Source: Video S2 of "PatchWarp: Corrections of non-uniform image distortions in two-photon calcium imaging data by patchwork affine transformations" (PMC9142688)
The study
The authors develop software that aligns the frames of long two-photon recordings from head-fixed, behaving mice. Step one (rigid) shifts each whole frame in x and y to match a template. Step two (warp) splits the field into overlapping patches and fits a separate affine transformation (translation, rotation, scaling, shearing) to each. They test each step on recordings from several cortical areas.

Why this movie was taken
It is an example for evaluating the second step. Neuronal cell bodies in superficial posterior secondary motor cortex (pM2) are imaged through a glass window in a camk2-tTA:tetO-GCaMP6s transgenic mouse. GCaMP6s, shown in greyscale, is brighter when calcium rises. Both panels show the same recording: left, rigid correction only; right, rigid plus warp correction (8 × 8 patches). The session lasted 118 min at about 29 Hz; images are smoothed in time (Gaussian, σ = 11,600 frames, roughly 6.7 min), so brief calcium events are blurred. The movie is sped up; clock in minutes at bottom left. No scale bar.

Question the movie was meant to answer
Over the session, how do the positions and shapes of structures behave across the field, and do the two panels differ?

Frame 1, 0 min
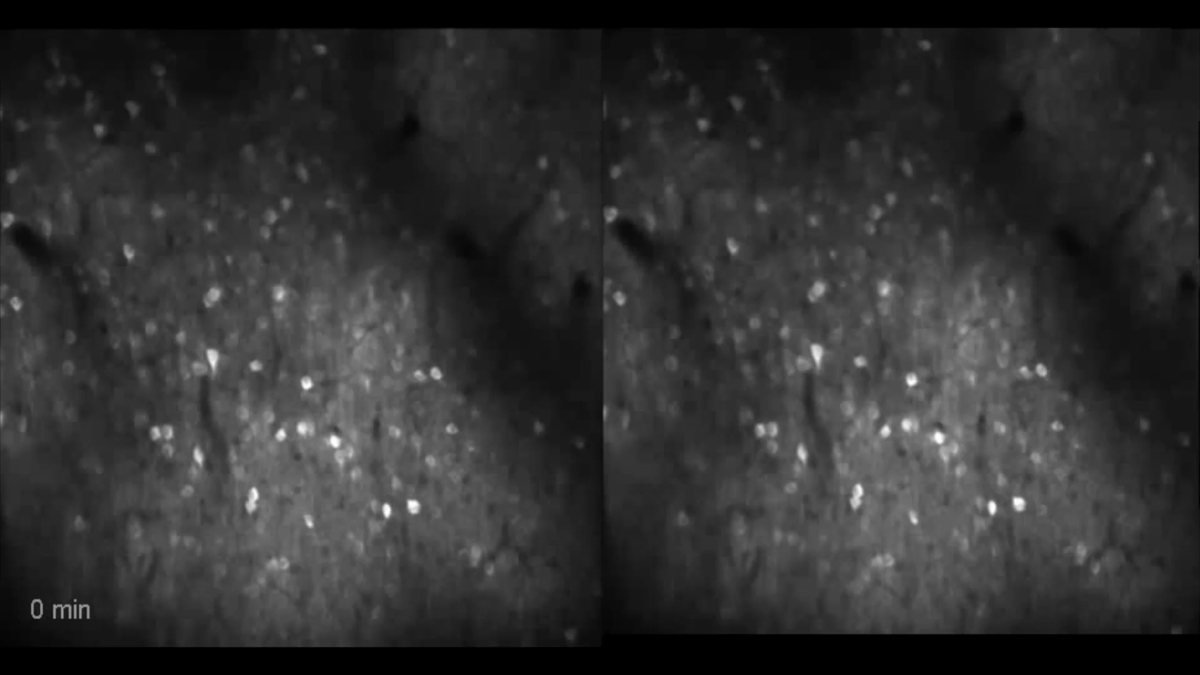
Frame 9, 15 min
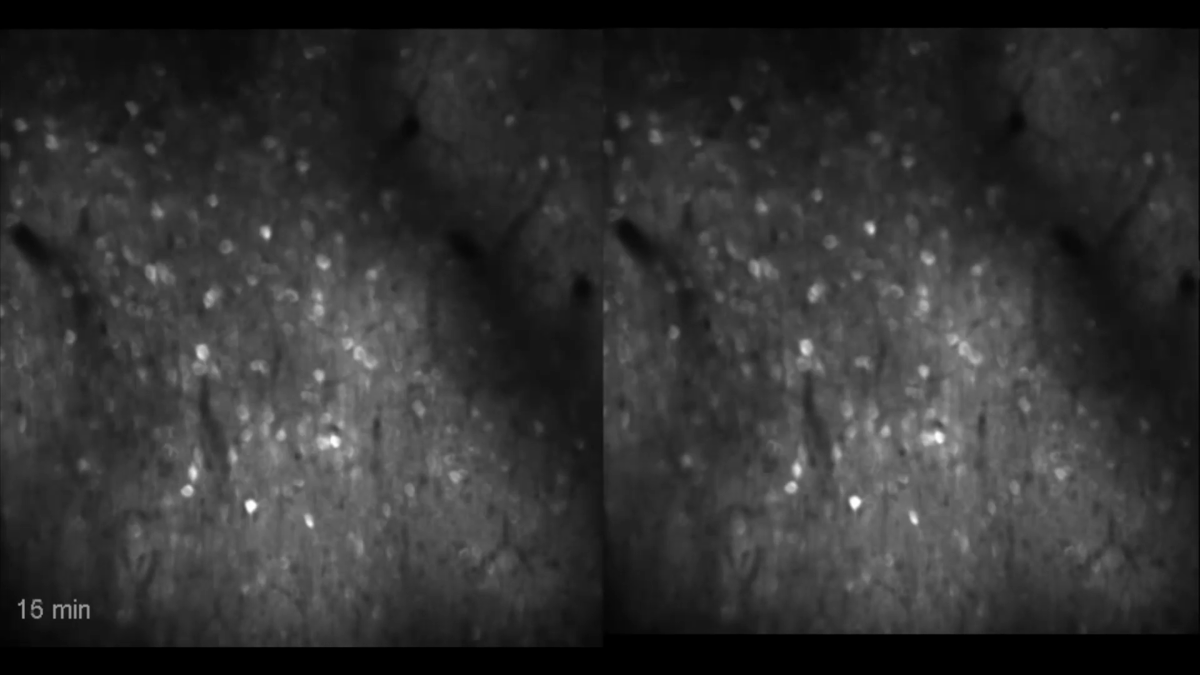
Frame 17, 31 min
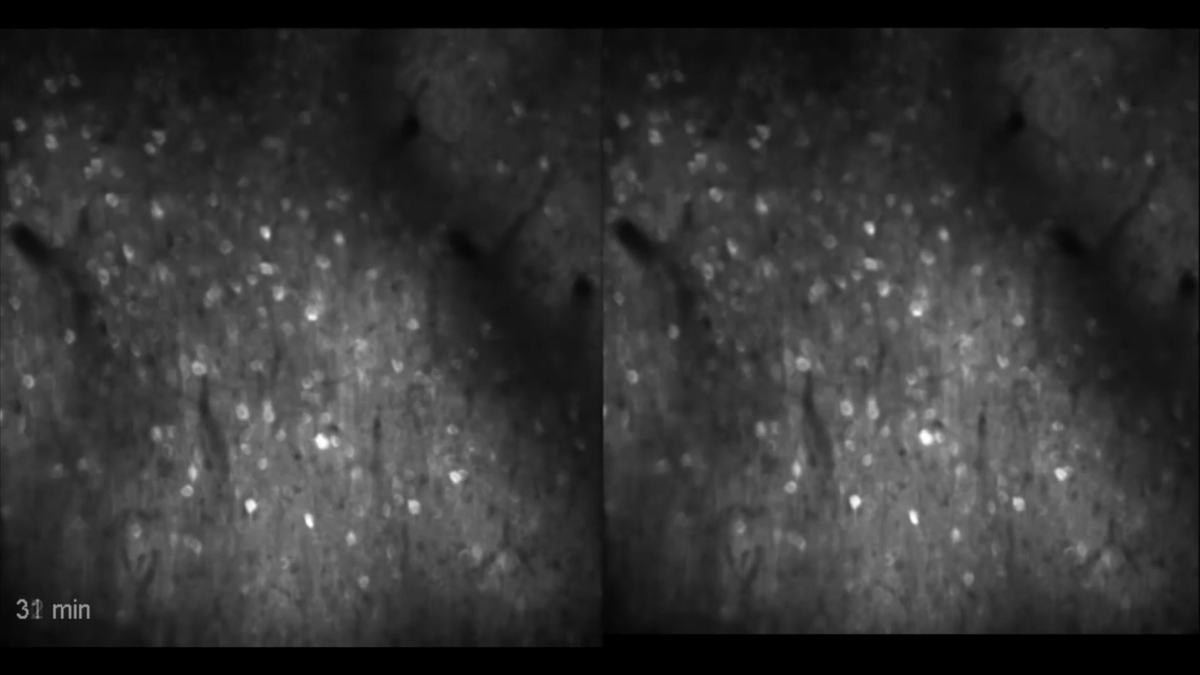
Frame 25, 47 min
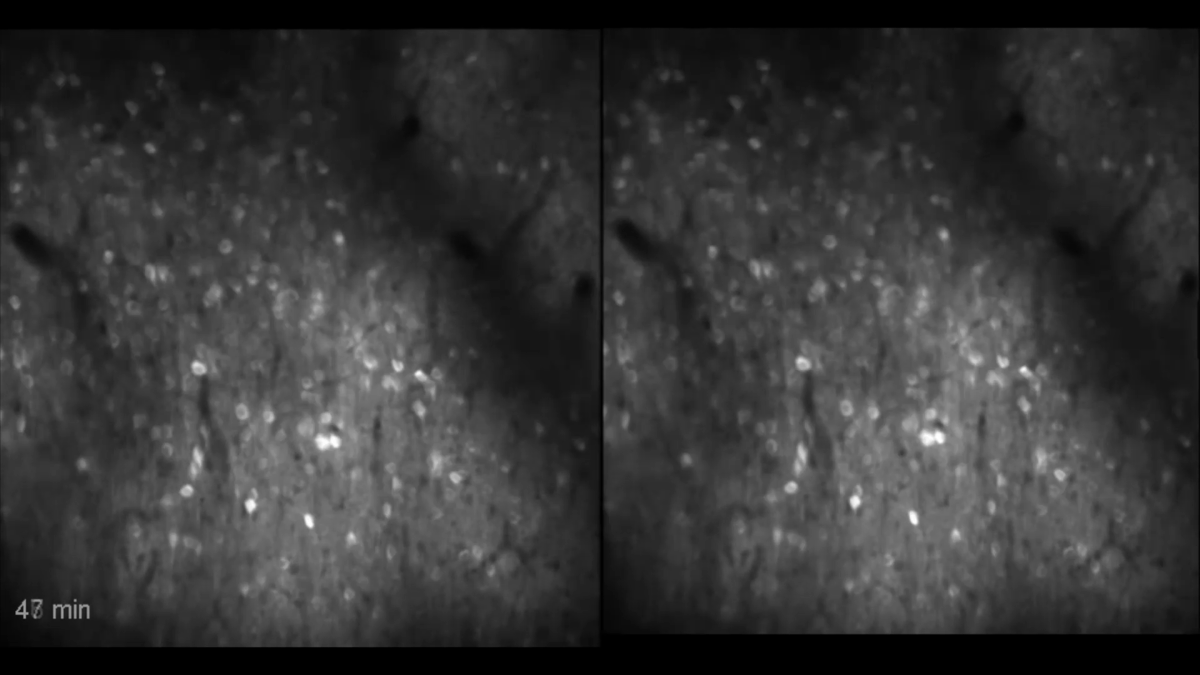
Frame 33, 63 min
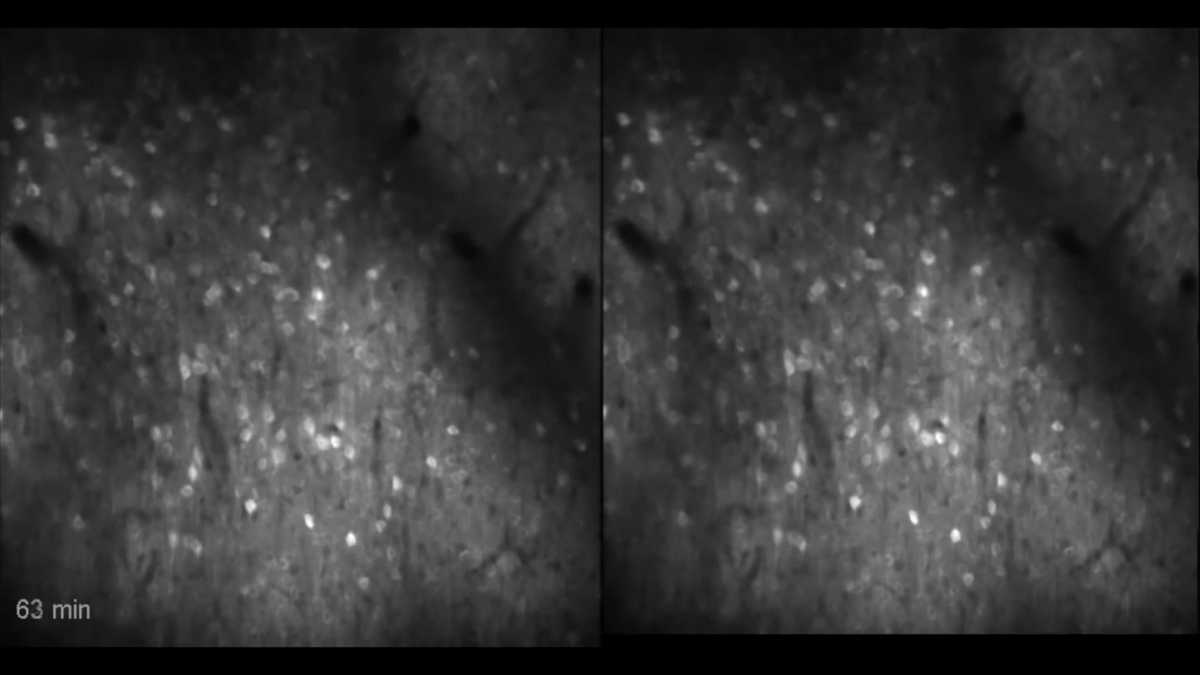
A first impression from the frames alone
A slow, nearly linear, field-wide stretch of about 1% with slight rotation, while neuronal activity reshuffles every 2 min. According to the measurements in the notes, the landmarks spread smoothly from about 0.1% at 15 min to about 1% at 116 min, with about 0.2° of rotation and no step at any activity handover. Swelling after a single disturbance might be expected to relax toward a plateau, yet no plateau appears. Inference: the cause could be real cortical expansion, slow axial drift through a tilted or curved focal surface, or drift in scan amplitude or magnification. The apparent centre of expansion is set partly by what the rigid step aligned to, so it should not be read as a biological origin. Whether the two image axes stretch equally would help: stretch along only one axis would point to a scanner, whereas equal stretch would leave tissue, focus and magnification open.

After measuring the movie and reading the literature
Slow, uneven image stretch over two hours
In one two-hour recording of mouse cortex the picture slowly stretched by about 1%, unevenly and with some skew, which is the distortion the movie was made to show and whose cause it cannot reveal.

What decides the cause is missing: there is no z-stack, bead control or temperature record, so cause and mechanism are untested.

What is seen: in this one session the cortex image slowly stretches. All 81 of 81 non-overlapping patches moved outward from the point of least motion. From start to end x grew 0.99% and y 0.80%, with 0.23 degrees of rotation; a synthetic 1% stretch was recovered and near-simultaneous frames gave almost none. Dark vessels and bright cells agree, so changing activity is not the source. The warp panel removes most of it.

It is not a simple expansion. A one-sided shear gives principal stretches of 1.18% and 0.61%. x-stretch is positive in 9 of 9 regions, but y-stretch cannot be told from zero in 2 of 9, at upper left and upper centre, and reaches about 1.8% at lower right. Left-out patches are predicted better by an affine or quadratic field (0.58, 0.44 px) than by isotropic stretch or axis gains with rotation (0.84, 0.81 px). Scan gain or magnification alone therefore does not suffice, although scan drift could supply the x part.

The mean rises from 0.07% at about 15 min to 0.94%, with no steps and no preference for a plateau. Against 'nearly linear', every component fits a curve better than a line, and x slows while y accelerates.

Other measurements against my tissue-or-mount reading: image correlation falls slightly with time separation and brightness rises about 21%, which allow focus drift; x dominates the axon movie, which stretches early rather than steadily; and in the retrosplenial figure late cells look displaced inward (by eye). One of one testable other movie stretches, but differently, so I make no claim beyond this session. The 17-second movie shows no stretch, though it is noisy.

Side result: 171 cells show no brightness memory between stored frames, whereas the stated 6.7-minute smoothing predicts a correlation of 0.98. The '2-min reshuffle' reflects nearly independent frames.

The paper shows this movie as an example of slow distortion and lists tissue change, mechanical instability and focal tilt as causes. Figs 1, 3, 4, 6, S2 and S5 give no stretch, shear or time-course values. A paper on cooling by water objectives offers one possible driver, without stretch in the passages read. The finding is real and ordinary; only the numbers are added.

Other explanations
(1) Scan-gain drift alone: leave-one-out error 0.81 px with rotation, and 0.73 px even when each axis may be nonlinear, vs 0.58 affine; not sufficient, but may supply the x term; 25% as a substantial part. (2) Optical magnification change alone: isotropic plus rotation gives 0.84 px and principal stretches differ; an optical estimate (inference) also needs implausible pupil misplacement; 3%. (3) Focus tilt or axial drift through oblique structures, named by the authors: for it, locally aligned correlation falls from 0.967 to 0.925 with lag, brightness rises about 21%, and a tilt could give uneven stretch; against it, most landmarks stay in view, dark and bright landmarks agree, detrended brightness vs strain r=-0.04. Not testable without a z-stack; 25% as main term. (4) Vessel dilation: maximum stretch at about 35 deg is not across the dark band (about 57 deg by eye); not otherwise tested; 5%. (5) Rigid registration artefact: whole-frame shifts cannot stretch; excluded. (6) Changing active cells: excluded by dark-only fit and null tests.

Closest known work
PMC9142688 (source, opened): nearest; same recording and same distortion, shown and corrected. Left as new: only the measured size, shear, unevenness and time course in one session. PMC6707784 (opened, passages only): a room-temperature water objective cools awake mouse cortex by 2-3 C and alters blood flow; a possible slow driver, no stretch in the passages read. PMC7438060 (not opened): affine alignment across sessions. PMC7318612 (not opened): axial motion correction with a reference volume.

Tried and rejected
Uniform isotropic expansion and pure axis gains: rejected by leave-one-out error. Strictly linear components: rejected, curves fit better in 4 of 4. Plateau in mean strain: no better than a line. Link to activity handover: r=0.17. Brightness tracking strain: detrended r=-0.04. Automated reading of the RSC figure: image unavailable to scripts, read by eye only. Searches on drift, scan stability and brain volume returned no matching within-session stretch.

